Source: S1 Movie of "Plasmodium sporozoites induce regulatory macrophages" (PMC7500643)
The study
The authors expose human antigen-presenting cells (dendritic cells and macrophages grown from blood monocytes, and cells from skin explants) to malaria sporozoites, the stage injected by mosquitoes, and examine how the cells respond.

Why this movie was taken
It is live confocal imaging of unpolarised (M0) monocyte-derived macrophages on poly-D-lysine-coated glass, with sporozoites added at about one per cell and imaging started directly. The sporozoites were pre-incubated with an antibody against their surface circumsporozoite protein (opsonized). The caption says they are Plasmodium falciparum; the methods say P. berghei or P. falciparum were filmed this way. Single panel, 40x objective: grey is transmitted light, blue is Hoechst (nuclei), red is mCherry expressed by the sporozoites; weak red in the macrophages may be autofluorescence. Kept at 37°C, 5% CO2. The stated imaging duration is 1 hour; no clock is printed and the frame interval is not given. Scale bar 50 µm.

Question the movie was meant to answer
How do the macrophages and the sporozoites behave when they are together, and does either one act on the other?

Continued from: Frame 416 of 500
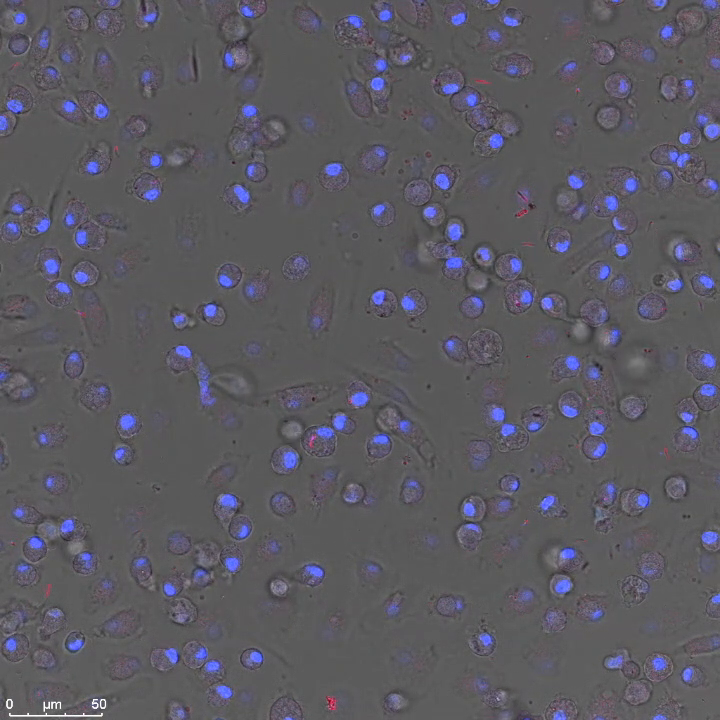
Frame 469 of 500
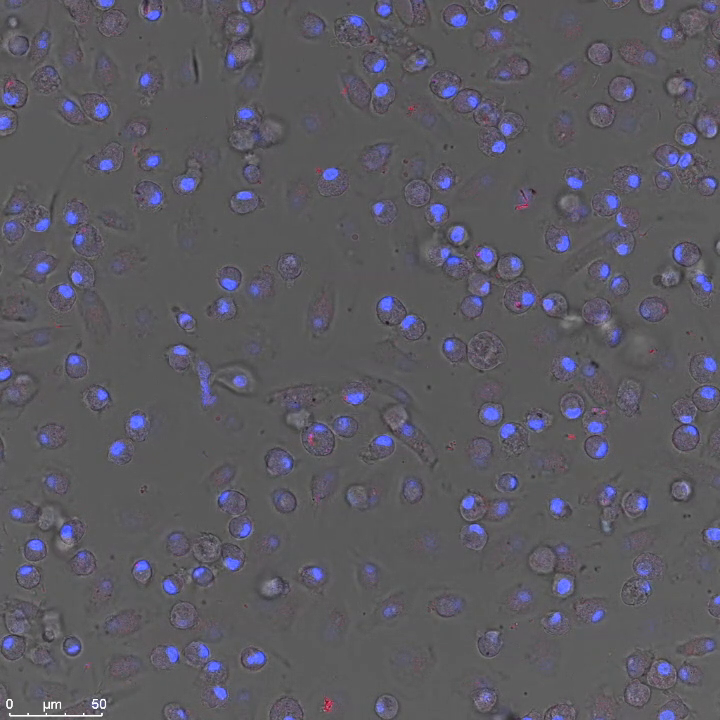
Captured sporozoites stay with their macrophages, and one cell gains a second. The rounded macrophage with the vacuole-like body keeps its mCherry beside that body. A new parasite comes in from about frame 444, slides against the same margin by about frame 460 and stays beside the first. The large rounded and clustered macrophages keep their signals beside their nuclei throughout, and neither shows obvious injury.

The contact I held back on at frame 416 looks more durable. The mCherry is lost from view until about frame 445, then a bright spot lies beside that macrophage's nucleus and is still bright at the end. This fits a held parasite or its remains moving through the plane, though repeated overlap is possible. The small rounded macrophage's spot is also visible again.

Near a macrophage margin, a free sporozoite turns between flat and upright almost in place. Tethering is likely, but its motor need not be what turns it. Macrophages still reshape locally without clear pursuit, and one previously out-of-focus cell brings its nucleus into view, probably by settling.

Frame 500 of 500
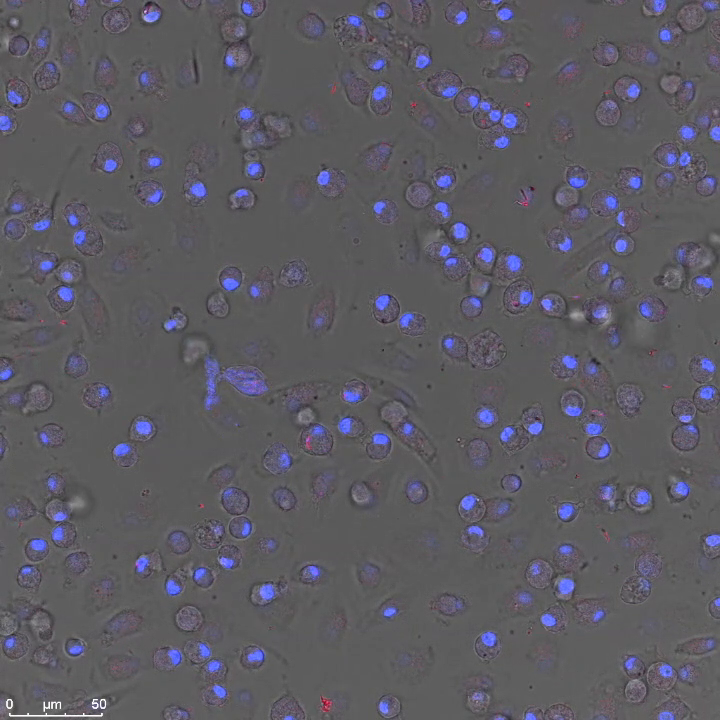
A macrophage abruptly loses nuclear integrity, the first such rupture caught here. The cell lying against the long Hoechst-positive strand comes back into focus with a compact nucleus. Over only about four frames, near frames 481–484, or roughly half a minute if the movie spans an hour, Hoechst signal fills the body as streaks and then stays spread. Chromatin has probably decondensed and escaped a ruptured nuclear envelope, as in lytic or extracellular trap-like death. The strand is probably DNA from a cell that died earlier; it was already a loose Hoechst-positive body at the start and stretched by frame 225. No sporozoite is visible on the dying cell, so handling, dye or light damage are as plausible as parasite wounding.

Elsewhere, the large rounded and clustered macrophages still hold their mCherry beside their nuclei. Two parasites remain side by side at the margin of another cell, and the bright spots beside two further nuclei persist.

Overall, free sporozoites mostly drift or turn in place and make brief contacts. A few that touch a ruffling margin end inside a macrophage's outline and are kept, probably through Fc receptor-driven uptake. One plane cannot prove internalization, and the movie shows neither pursuit from a distance nor parasite-driven invasion.

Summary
Opsonized sporozoites settle among ruffling macrophages that hardly travel, and the two meet mostly by chance. No clock is printed; if 500 frames span the stated hour, each is about 7 s. Free parasites turn and shift in short, erratic steps with a shared slow drift, as thermal motion plus flow in the dish would give; none glides. One turns for about 200 frames within some 5 µm, so it is tethered. Most contacts end with no clear mCherry left in the cell, but several do not. A large rounded macrophage carries a parasite from frame 1 to 500. An oval one catches one in its ruffles at about frames 36–44 (~5 min). A clustered one spreads over one at about frames 178–193 (~22 min) and keeps it to the end, and a small rounded one encloses the tethered parasite by about frame 240 (~28 min). In the last of these the streak breaks up within about 30 frames; in the oval cell it fades slowly. Near frame 482 (~58 min), one cell's Hoechst signal spreads through its body.

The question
Mostly yes for the macrophages. They do not pursue parasites from a distance, but at contact their ruffled edges close over some of them (frames 44, 193, 242), and these stay inside the outline while other contacts fail (frames 119, 303). Antibody-driven phagocytosis fits best. No discrete cup is resolved, one focal plane cannot prove a parasite is inside, and signal loss in two cells suggests but does not show digestion. For the sporozoites, no gliding, parasite-driven entry or wounding is shown: their turning could be passive, and the dying cell has no visible sporozoite. Without an unopsonized macrophage control, the antibody's effect on motility or capture cannot be judged.

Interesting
1. Captured parasites have different fates. The clustered macrophage's stays bright for over 300 frames, while in the small rounded cell the streak fragments and in the oval cell it fades to granules. Bleaching cannot explain the difference; focus could explain part. Parasite viability at capture or phagosome maturation may differ. Z-stacks, a phagosome acidification marker and inside/outside staining would test it.

2. One macrophage's compact nucleus becomes body-wide Hoechst streaks in about four frames, beside a DNA-like body that had itself stretched to about 30 µm near frames 187–217. This could be lytic or trap-like death. The redistribution is clear but its cause is not. Membrane-impermeant DNA dye, citrullinated histone staining and parasite-free, dye-free or low-light controls would test it.

3. A parasite lands on a flat, spread cell at about frames 88–100, lies over its nucleus from about frame 141 and stays to the end, while that cell's Hoechst fades. A clump-associated rod drifts up to make a V with it by frame 500. Parasite-linked injury or detachment is possible, but confidence is low because spread nuclei without parasites also fade, suggesting a focus shift. Z-stacks with a membrane-integrity dye would separate these.

